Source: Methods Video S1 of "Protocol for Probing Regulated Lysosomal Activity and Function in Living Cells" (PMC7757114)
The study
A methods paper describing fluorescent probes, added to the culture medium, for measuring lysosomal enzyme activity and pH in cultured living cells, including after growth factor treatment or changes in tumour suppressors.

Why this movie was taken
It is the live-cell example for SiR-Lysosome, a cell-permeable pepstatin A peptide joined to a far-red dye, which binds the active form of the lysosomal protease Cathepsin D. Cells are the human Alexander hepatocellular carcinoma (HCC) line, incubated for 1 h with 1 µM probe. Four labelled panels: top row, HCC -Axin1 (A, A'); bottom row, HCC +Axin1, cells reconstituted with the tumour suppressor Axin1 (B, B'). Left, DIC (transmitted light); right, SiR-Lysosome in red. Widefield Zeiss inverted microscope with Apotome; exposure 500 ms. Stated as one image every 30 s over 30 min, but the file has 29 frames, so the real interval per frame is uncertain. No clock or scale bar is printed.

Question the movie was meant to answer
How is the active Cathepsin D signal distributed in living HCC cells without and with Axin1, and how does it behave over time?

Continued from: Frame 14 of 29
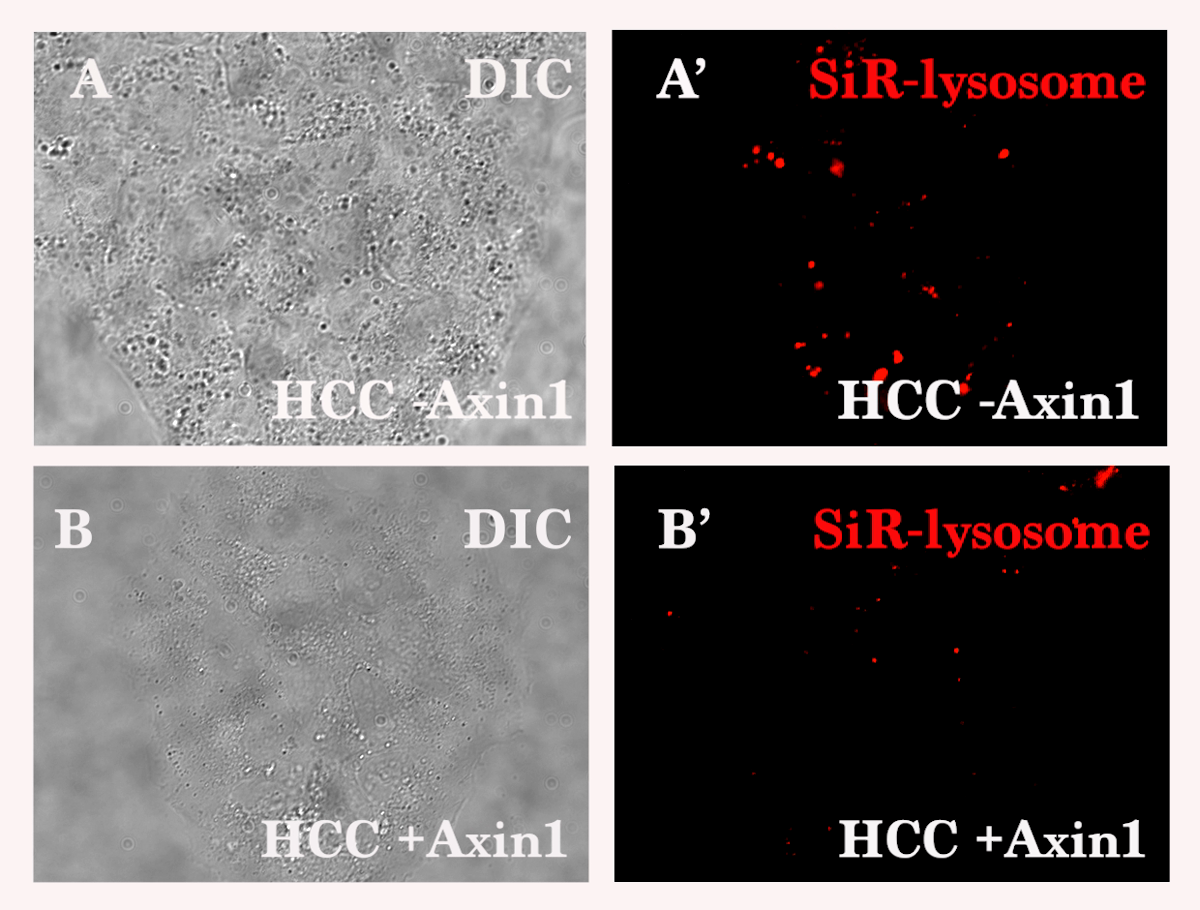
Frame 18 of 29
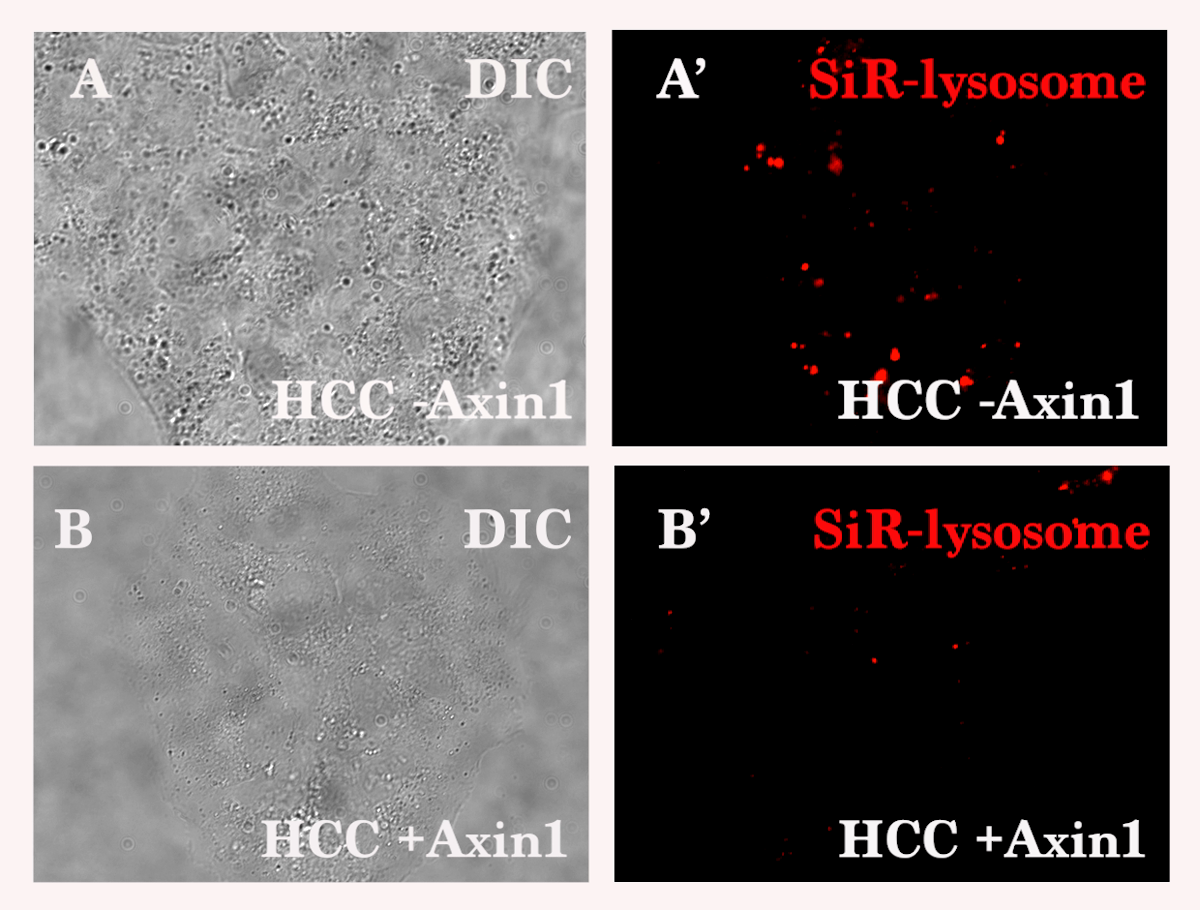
Lysosomes in both populations keep rearranging without visibly committing to fusion. In the Axin1-reconstituted cells, the elongated body at the field edge breaks up over the next two frames and ends as a chain of separate spots with one bright member. This argues that its earlier condensation was reversible clustering or overlap in depth. Most other puncta there fade and only some faintly return, while the right-central lysosome persists. The immobile specks over dust rings dip and recover with them, so detection explains much of this fading and it is not evidence of bleaching or probe loss.

Without Axin1, displayed label is also low, and the large upper-left body is faint without shrinking much. The upper-right body moves a short way toward the upper side of the colony and becomes more upright, looking like two adjoining spots, while the upper-left row regroups into a cluster with one outlying spot. Neighbours taking different courses again suggest local tugging, probably by motors, or cytoplasmic jostling. Large bodies near the lower margin barely move, so the abundance of active Cathepsin D still separates the populations.

A dark shadow lies over mid-colony cells for a single frame and leaves their vesicles intact, consistent with drifting material.

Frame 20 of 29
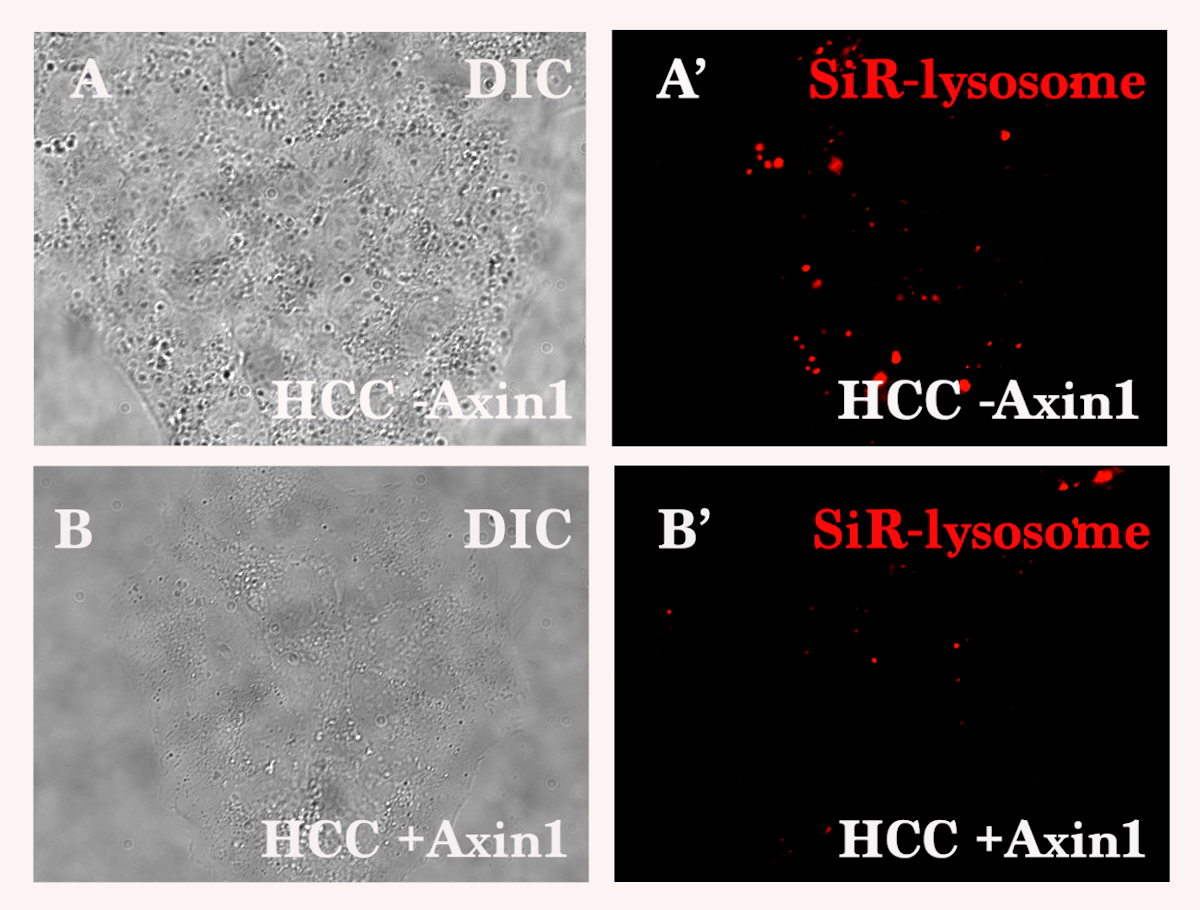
Lysosomes at the edge of the Axin1-reconstituted field gather again: the chain draws into an elongated body with one separate spot and brightens by over half. The immobile specks rise by only about a quarter in that step, so the gain goes beyond detection. Its repeated spreading and gathering fits lysosomes that cluster or overlap without stably fusing. Elsewhere with Axin1, puncta near the left margin and just below the right-central spot are clearer by the last frame, while another at the left and the upper-right pair fade. The brightening is partly the general rise in detection; the losses against it are more likely changes in depth or position. Neither points to new enzyme.

Without Axin1, the upper-right body first looks like two adjoining spots, then becomes one compact spot slightly farther outward, so it is probably two organelles turning or overlapping, though a deforming endolysosome is possible. A central pair separates, and a punctum to its upper right appears faintly and then brightens, partly with the general rise. The large lower bodies scarcely move, and these cells keep the richer pool of labelled lysosomes.

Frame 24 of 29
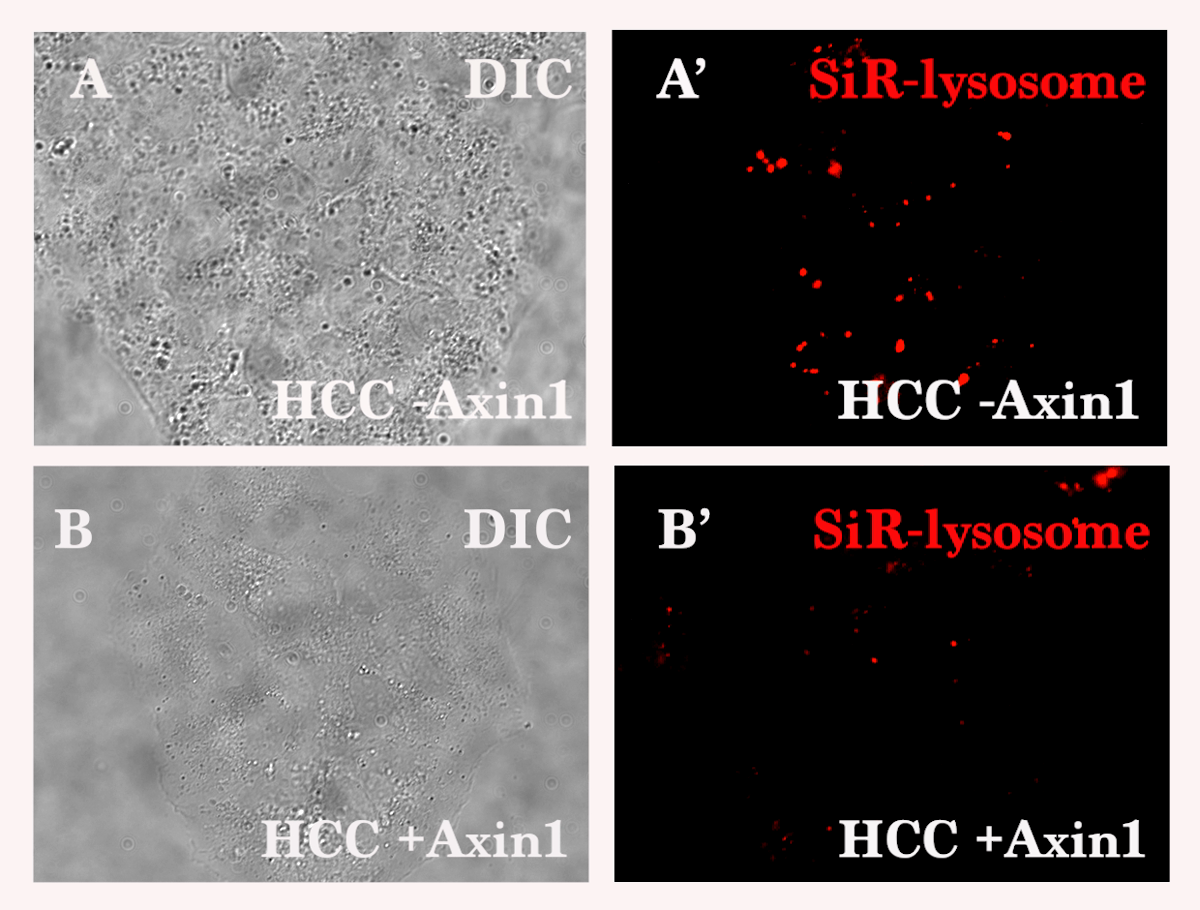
More lysosomes carrying active Cathepsin D come into view in the cells without Axin1. A slanting string of small puncta builds up mid-field over several frames where only faint spots showed just before, and the upper-right body broadens sideways with a separate punctum now below it. The string remains after a one-frame surge in brightness passes, so it is not only a detection change. Transport into the region would fit its alignment, and a change in cell height, suggested by thin ridges sharpening among the vesicles, could contribute. New enzyme maturation is not needed. During that surge the upper-left spots merge into one clump and then reopen, so brightness alone can make neighbours look fused. The lower bodies are less fixed than earlier notes suggested: one shifts upward while its large neighbour fades.

With Axin1, the field-edge group holds a large bright body through all four frames, about twice its brightness when the immobile specks were last this bright, so more label has probably gathered there. Faint groups emerge at the left margin, above centre and near the lower margin. The right-central punctum's faint close neighbour becomes clear for about three frames, then fades. Labelled lysosomes inside the colony remain dim and sparse, so the contrast between populations persists.

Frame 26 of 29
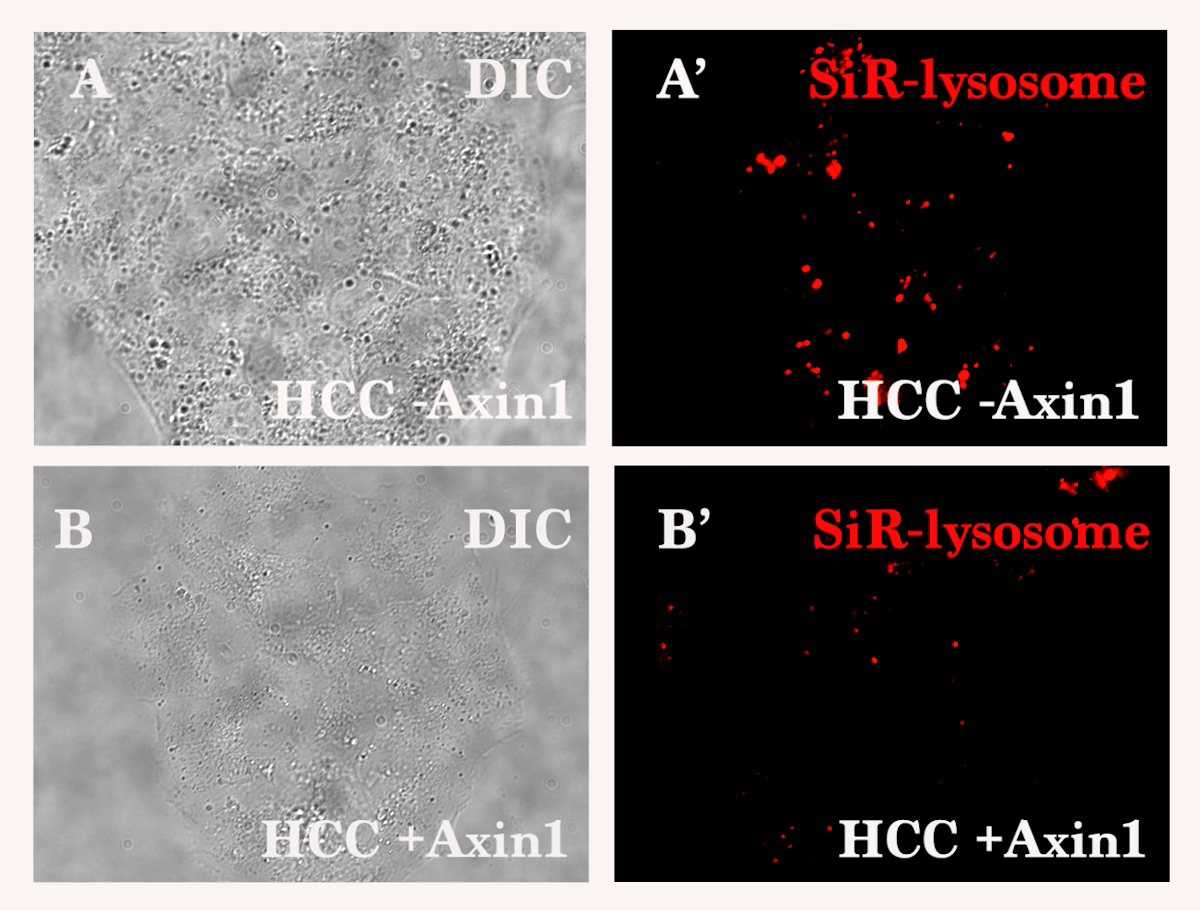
Both populations show more of their active Cathepsin D pool, but because detection improves rather than because enzyme matures. SiR-Lysosome first dips slightly, then rises within one frame. Without Axin1, fine puncta appear above the large body near the upper left and along the top margin, and several large bodies brighten and broaden. With Axin1, the lower group sharpens into separate specks and the left-margin puncta become clearer. Nearly every spot in these two separate fields brightens in the same frame, and the immobile specks over dust rings roughly double in one and gain over half in the other. Focus, probe uptake or biology in either population would not lift specks outside the cells.

Without Axin1, the upper-left spots now join into a lumpy clump, which brightening and close packing can explain without fusion. The mid-field string loosens as its members shift different ways, which weakens the earlier idea of aligned transport. With Axin1, the field-edge group becomes ragged again, but labelled lysosomes elsewhere stay small and sparse, so the contrast survives the brighter view.

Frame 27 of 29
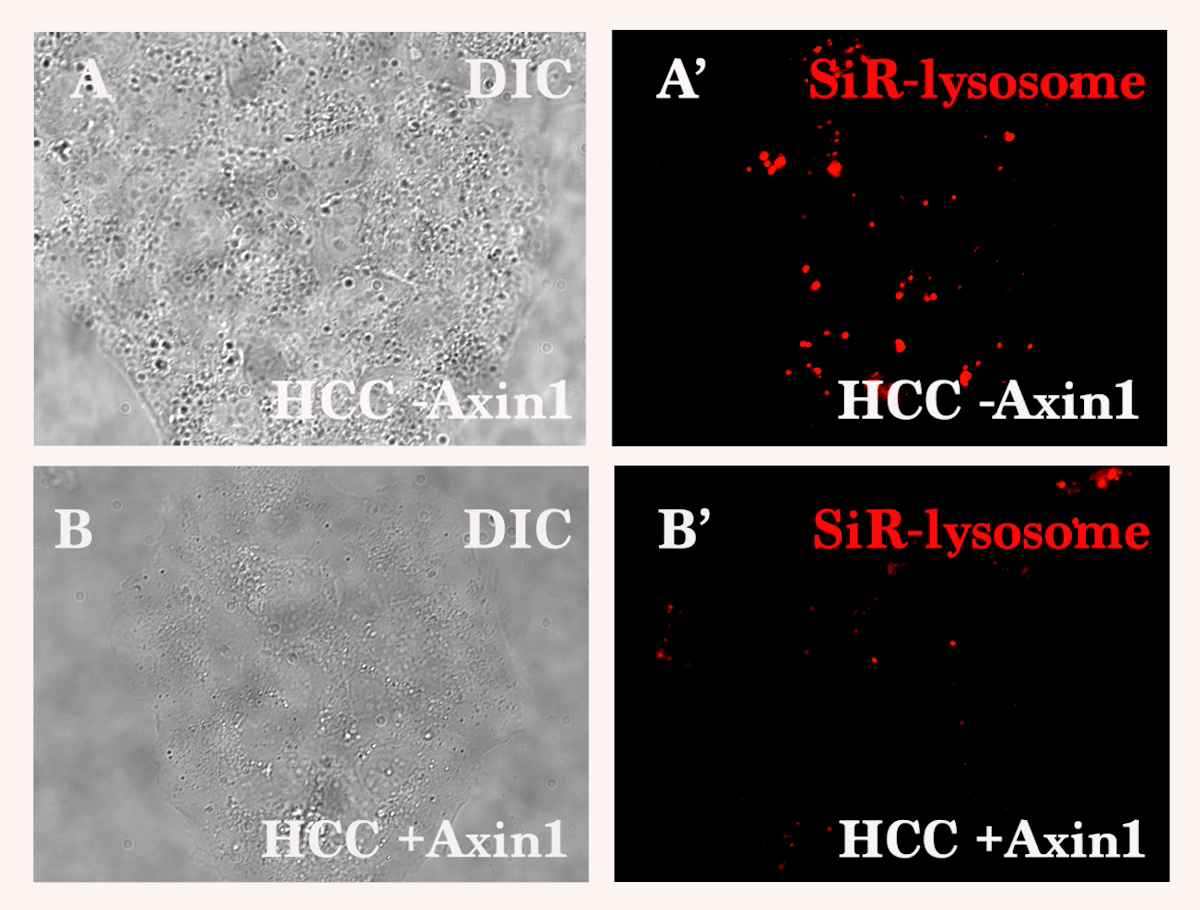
Lysosomes in both populations lose part of the label that appeared a frame ago, and the immobile specks over dust rings dim by about as much, so the rise and fall come from detection rather than Cathepsin D maturing and disappearing. Without Axin1, the large upper-left body becomes rounder and more compact, the fine puncta above it thin out, and a large body near the lower margin dims. With Axin1, the central specks and lower group fade, while the right-central punctum persists.

Some rearrangement goes beyond that. Without Axin1, the upper-left clump opens into several adjoining spots with one outlier. Dimming helps to resolve them, but distinct members argue for packing rather than fusion. A central pair turns to lie side by side, which brightness cannot explain. With Axin1, the smaller part of the field-edge group breaks into one bright spot and faint specks, while its main body stays compact. The cells without Axin1 still show the richer active Cathepsin D pool.

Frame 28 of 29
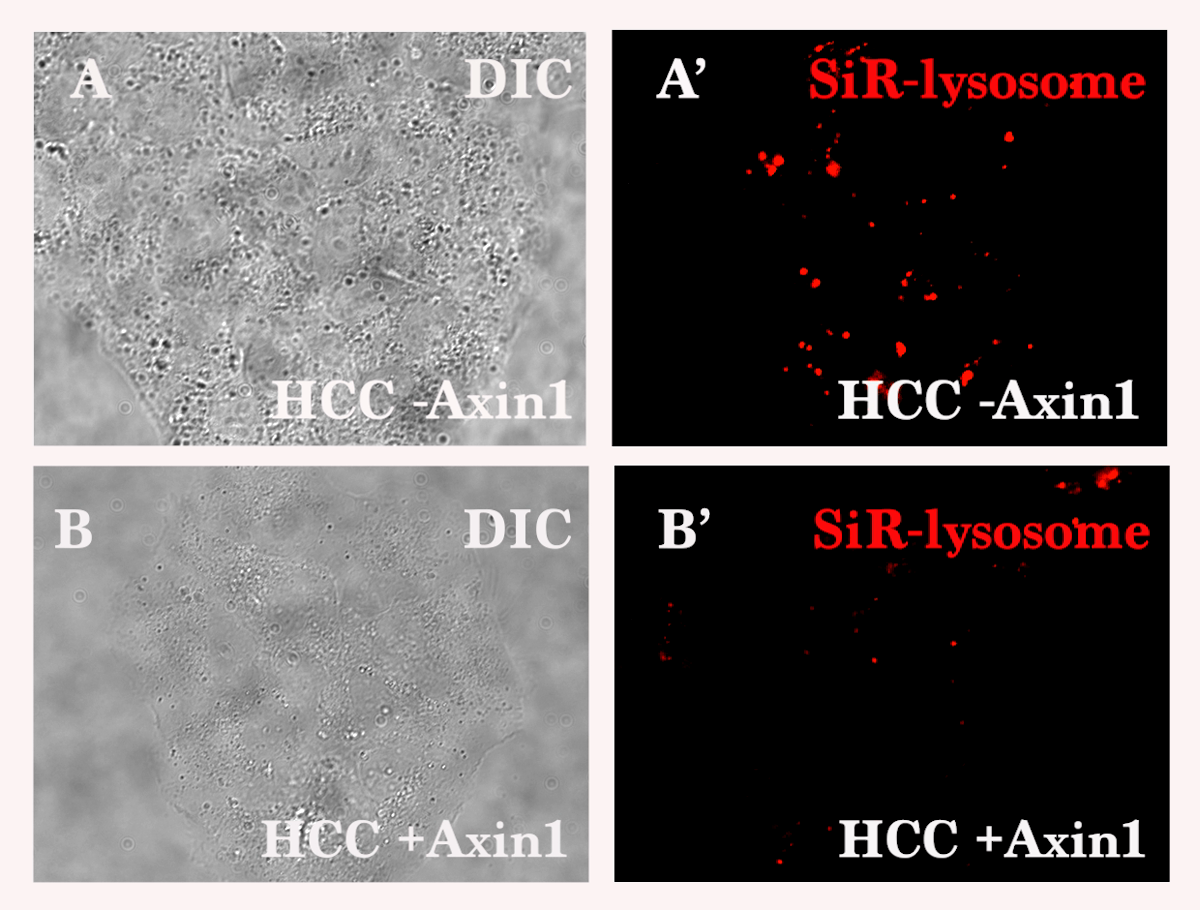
Lysosomes lacking Axin1 keep their active Cathepsin D while their positions shuffle locally. The upper-left group, several adjoining spots a frame ago, is now clearly three bodies with one outlier, further evidence that this clump was packed lysosomes rather than one fused organelle. In the central cluster, a lower spot dims as the one above it strengthens, and two neighbours draw together, as overlap or tugging would produce, while the large lower bodies hardly move. At the left edge, refractile vesicles again rearrange without label, so active vesicle movement there does not require much active enzyme. Nearby cells along that edge also show almost none, so this may be a property of those cells rather than of the clump.

With Axin1, the field-edge group keeps its compact body while its outlying specks weaken. The left-margin puncta and several right-side specks fade, but one spot in the lower group strengthens and the right-central lysosome persists. The immobile specks dim by about a fifth in both fields, so the general fading is detection; the lower spot's gain against it is more likely a change in depth or position. The population contrast holds.

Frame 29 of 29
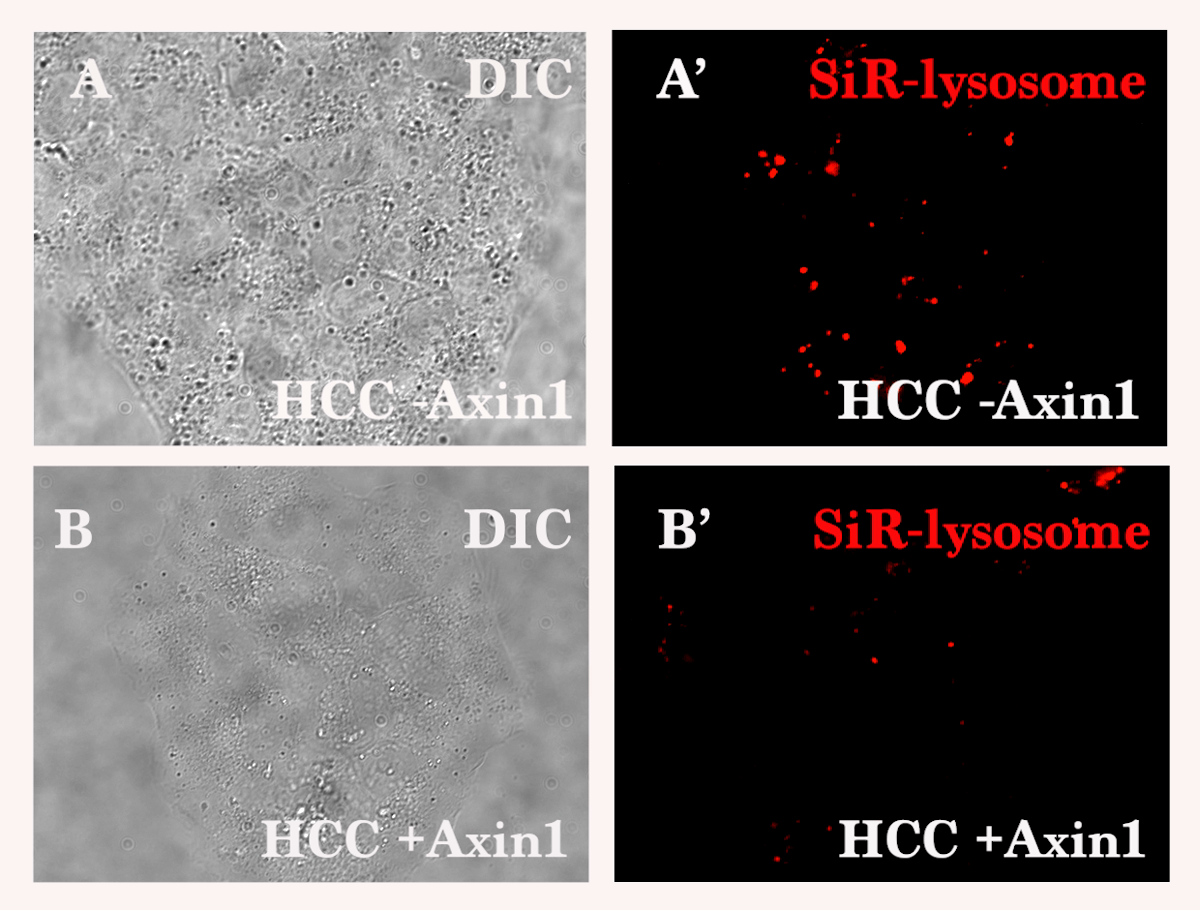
Lysosomes in both populations end the movie still shuffling locally, with no rise or loss of active Cathepsin D that can be separated from detection. Without Axin1, the three upper-left bodies and their outlier stay separate, the upper-right body gains a short upward tail, and the large lower bodies hold their places. A mid-field punctum and a diffuse lower body fade as the immobile specks also dim, so those losses need not be biological.

With Axin1, the right-central lysosome persists, slightly displaced. The upper left-margin spot brightens in step with the specks, while some below it dim, and the field-edge group keeps a bright body with a clearer separate spot.

Across the movie, cells without Axin1 keep more and larger labelled bodies: about 40 per frame against 10 to 25 with Axin1, leaving out the specks and the field-edge group. The specks were equally bright in both fields through the early frames, so display or illumination alone did not create this difference, which is consistent with Axin1 restraining the lysosomal pool. One field each, with possible differences in probe uptake, cannot establish cause, and probe occupancy does not measure proteolysis.

